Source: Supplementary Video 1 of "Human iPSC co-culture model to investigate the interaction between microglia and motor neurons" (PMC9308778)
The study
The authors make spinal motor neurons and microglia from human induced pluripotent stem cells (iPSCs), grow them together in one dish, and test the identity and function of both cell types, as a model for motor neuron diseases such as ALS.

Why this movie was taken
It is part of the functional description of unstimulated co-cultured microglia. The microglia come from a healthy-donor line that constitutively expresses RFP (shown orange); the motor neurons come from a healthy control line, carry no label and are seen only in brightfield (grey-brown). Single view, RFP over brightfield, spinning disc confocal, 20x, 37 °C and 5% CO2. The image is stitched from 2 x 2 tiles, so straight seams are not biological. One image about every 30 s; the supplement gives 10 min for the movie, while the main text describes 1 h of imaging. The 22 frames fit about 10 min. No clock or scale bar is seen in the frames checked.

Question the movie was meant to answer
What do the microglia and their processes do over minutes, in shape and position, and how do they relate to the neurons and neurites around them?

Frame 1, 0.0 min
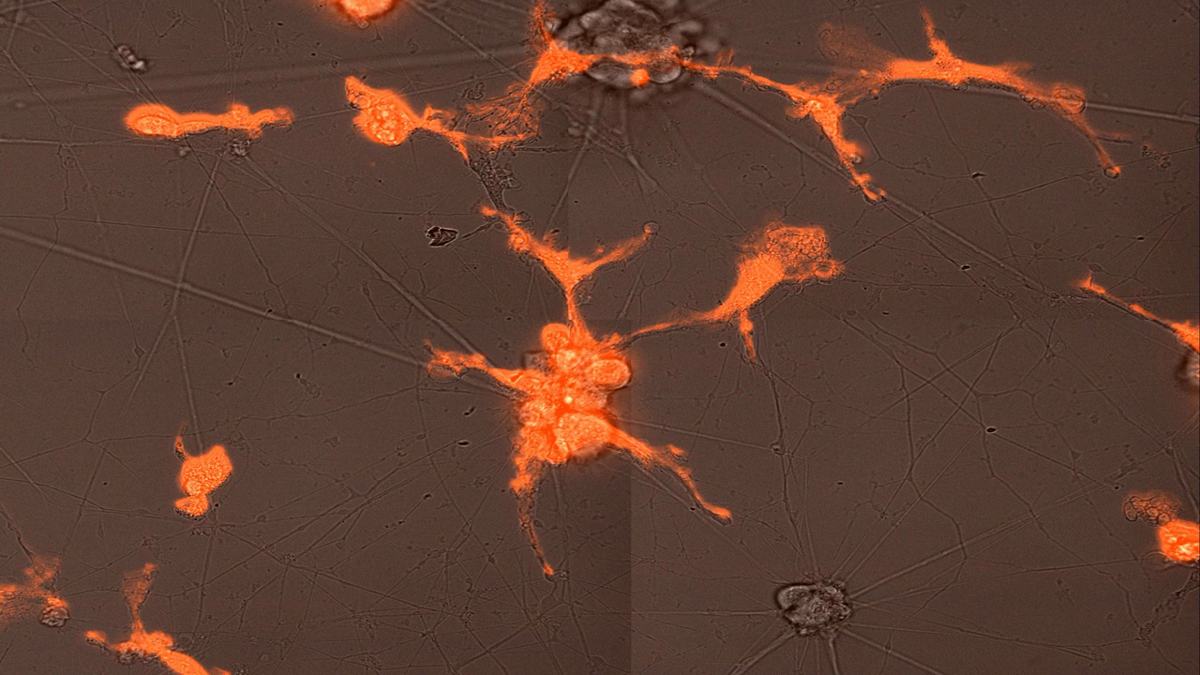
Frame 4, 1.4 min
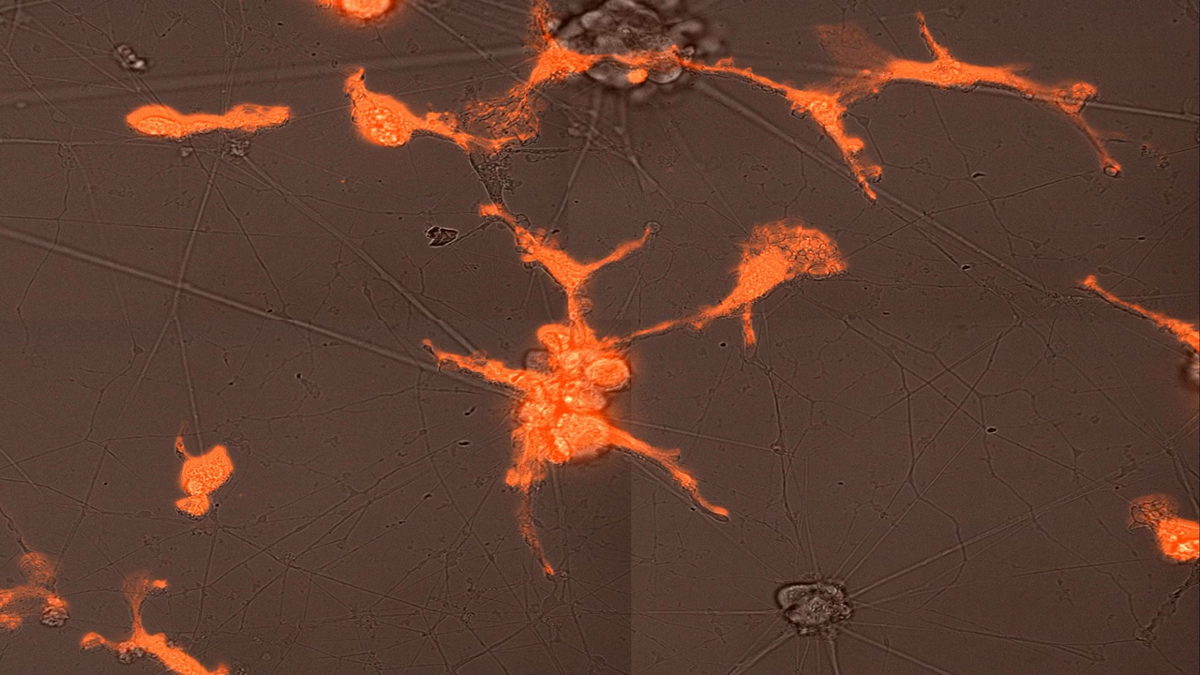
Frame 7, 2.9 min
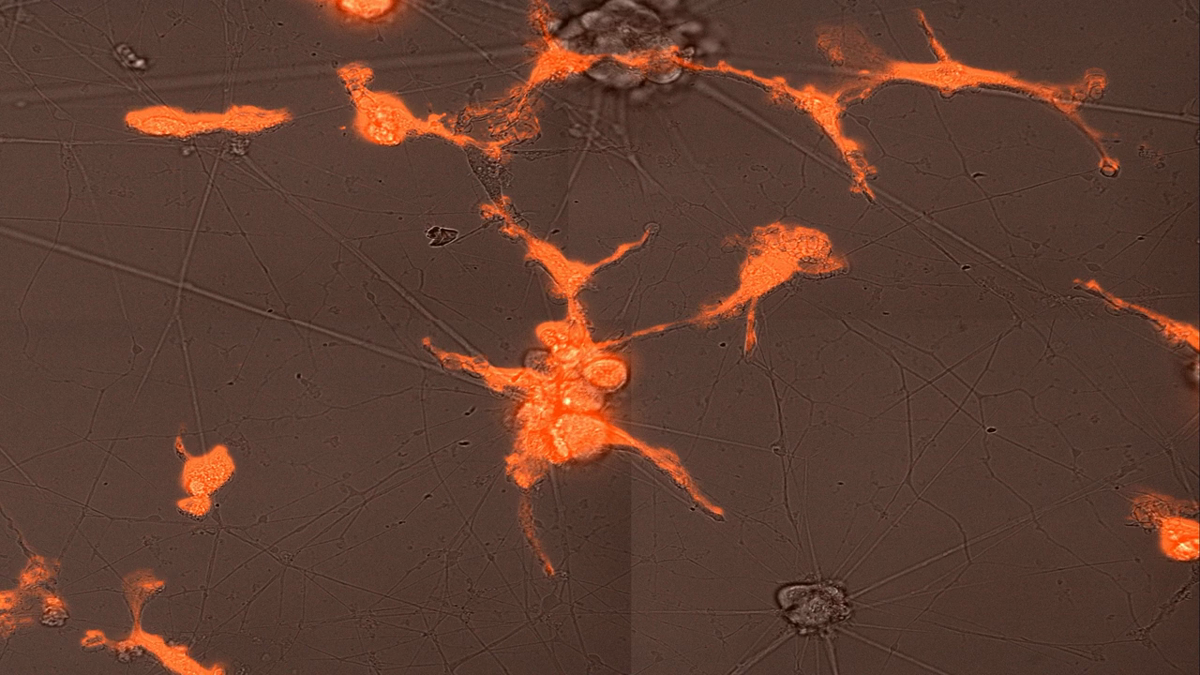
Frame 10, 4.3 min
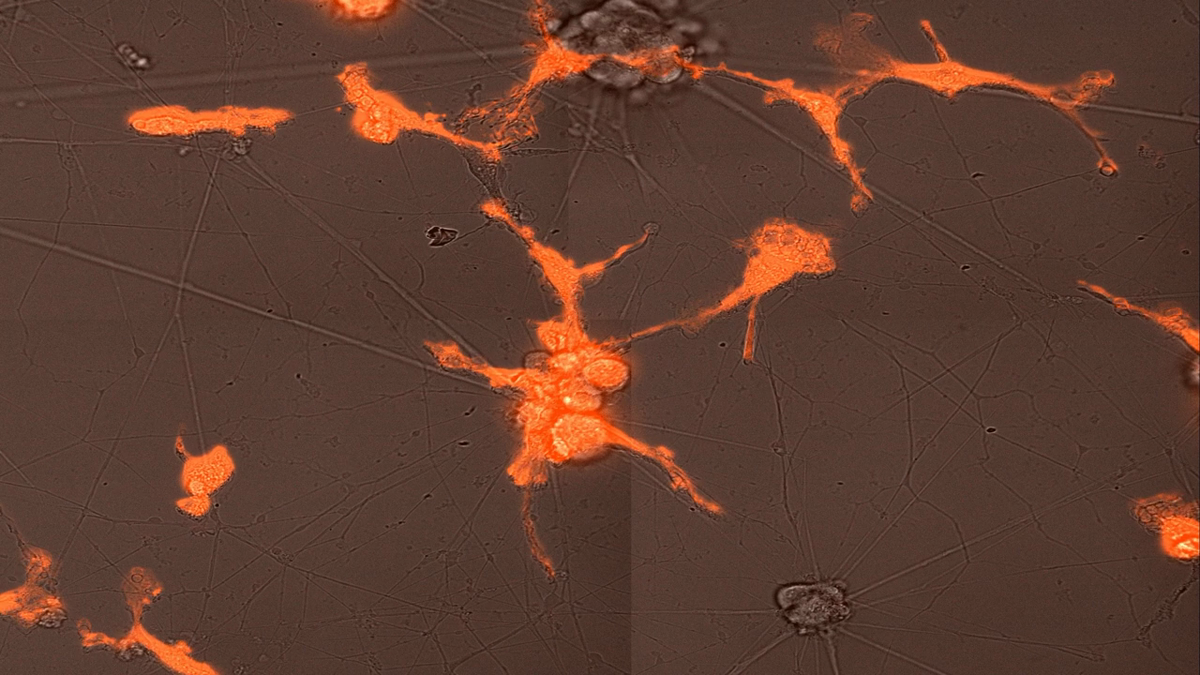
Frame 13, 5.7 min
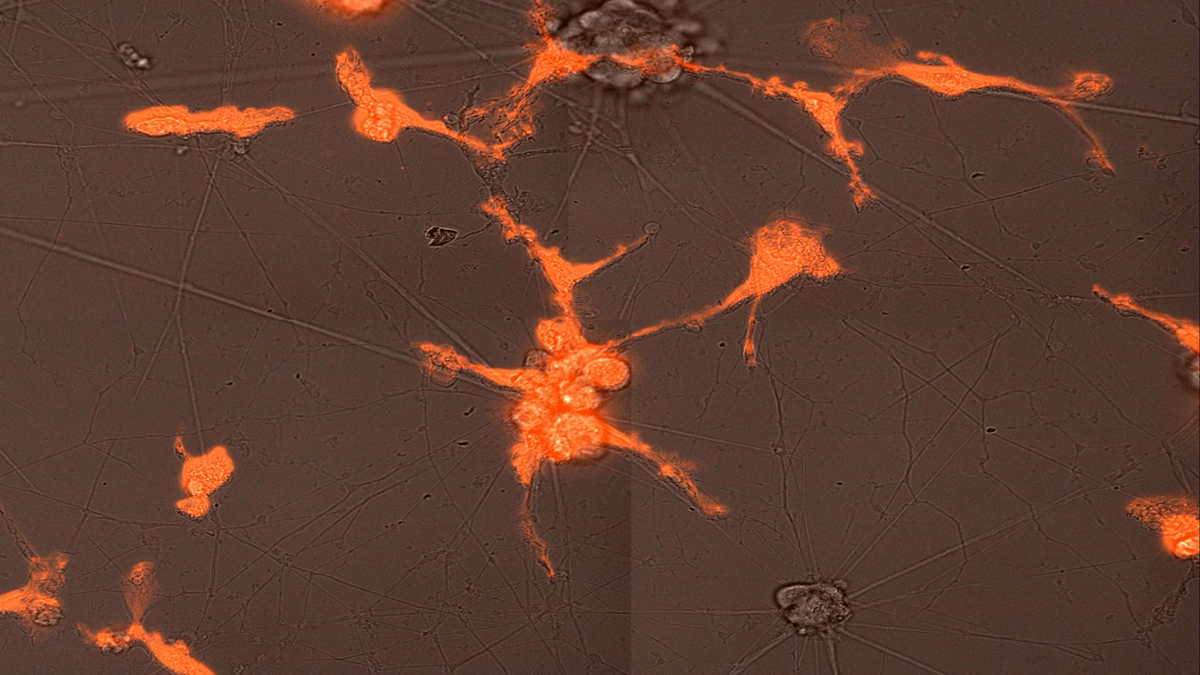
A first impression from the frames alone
The doomed body becomes more distinct from the microglia minutes before it swells. Seen: early on the granular body looks like the bulging middle of one spindle-shaped cell; from about 5.2 min it stands out below the elongated cell as a separate ball, and a smoother RFP-positive rim shows around its granular core by about 6.2 to 7.1 min. Inference: it may be a second microglia being released, a partly wrapped dying cell that its partner fails to engulf, or a compartment expelled by one cell. All would be unusual, and the change precedes the clear swelling.

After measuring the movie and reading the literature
Microglia rounds up beside neighbour, then bursts
One microglia that overlaps a neighbour pulls in one edge and then swells and bursts while the neighbour keeps its fluorescence; the two were probably separate cells from the start, and a similar contraction is seen in a microglia that does not burst during the movie.

What cannot be shown comes first. The movie has one view, no nuclear label and a red channel near its ceiling, so it cannot count cells directly or show wrapping. My base-rate test also went against the idea that the change marks a doomed cell: of four other microglia, the right bulbous one contracts by 16% over the same frames and does not lyse during the movie. Two others stay within 4-6%; the fourth is cut by the image edge.

What is seen is this. A granular, rounded microglia overlaps an elongated one. In the last two minutes it swells, puts out a large bleb and loses its RFP, leaving a pale ghost. A red haze spreads outward from it, which fits rupture with loss of contents.

Before that, the body does become more distinct, in this 1 of 1 case. Its lower-right edge pulls in, and its rounded area falls 12% by frame 12, then rises by a third. Fixed debris stays within 0.4 px with steady sharpness, so drift or focus alone does not explain it. Several earlier control boxes were off target and are withdrawn. Most of the retraction is over by 4.3 min, earlier than the first reader said, and the left notch forms as the partner extends an arm.

The new rim is not confirmed. A smooth flank exists from frame 1, is moderately larger in frames 6-14 and then shrinks. Clipped red makes the pair look like one spindle.

Two overlapping cells from the start is the best reading (about 72%). The core has its own border in frame 1, flanks on both sides of the elongated cell vanish with the body, and the partner's arm and tail keep their green signal while the body core loses about 40% between frames 17 and 22. A mask-wide red measure fell by about 10% after frame 18, possibly through loss of overlying body signal. Partial wrapping is less likely but open. Death mode and cause are untested; phototoxicity is possible.

Movie S2 has two likely cases of abrupt RFP loss but cannot resolve the rounding. In what I read and viewed, the paper does not report the event; Fig. 6A shows the pair without comment. The nearest paper opened, PMC6294780, already describes rounding before rupture in necroptotic and swelling in pyroptotic macrophages. What is left is one more setting for a known kind of death.

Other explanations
(1) Partly wrapped dying cell that its partner fails to engulf, about 13%. For: close overlap; RFP on both sides; partner moves along it. Against: no cup seen closing; the flanks swell and vanish with the body. Not excluded without 3D.
(2) Late separation of a joined pair or a compartment expelled by one cell, about 7%. For: one outline in clipped red; no nuclei shown. Against: separate core border in frame 1, no thinning neck seen, partner arm and tail not drained.
(3) Display saturation or focus change accounting for the whole observation, about 8%. For: red clipping explains the 'single spindle' look and much of the rim. Against: one-sided edge retraction with fixed debris stable in place and sharpness.
Separate from these: whatever the cell count, the contraction may be ordinary microglial shape change that merely happened before death; the right bulbous cell shows such contraction without lysis.

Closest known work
NEAREST, opened passages: PMC6294780. Spinning-disc imaging of mouse macrophages: necroptotic cells detach and round up before losing membrane integrity, with balloon-like blebs; pyroptotic cells stay attached and swell by up to 30-50%, starting about 13 min before rupture with one trigger. Same: rounding or swelling before rupture. Different: death was induced; mouse cells; no overlapping neighbour described in the passages read.
PMC5682879, opened passages: mouse macrophages stop moving and swell; tdTomato and GFP are lost 4-5 min after dye entry. Same: loss of cytosolic fluorescence. Different: toxin-induced.
PMC10517114, opened passages: related iPSC microglia-motor neuron co-culture study; nothing on this found there.
Abstract only: PMC7456507 (microglial pyroptosis); PMC10820749 (glia passing dying cells to microglia in zebrafish).
LEFT AS NEW: only the setting, one unstimulated human iPSC microglia dying in contact with a sister that retains its RFP.

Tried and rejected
First control boxes were misplaced: the debris boxes missed the debris, the isolated-cell box cut the cell, the upper-left cell box was empty, and the right-bulb box cut the bulb. They were replaced by boxes drawn on the image. Automatic core segmentation jumped between core and arm (areas about 1000-2350 px), so its rim widths are not used. Opening radius 14 merges the partner. Right-flank smooth area is only 1-27 px, too small to use. ROI 'dome_UR' lay mostly on the partner. Vacuole and debris tracks in a check are weak or misplaced and are not used. Haze not fitted for a diffusion coefficient (display units). Eight literature searches (35 plus none further counted as reading) cover titles and abstracts only; a missing hit is not proof of absence.

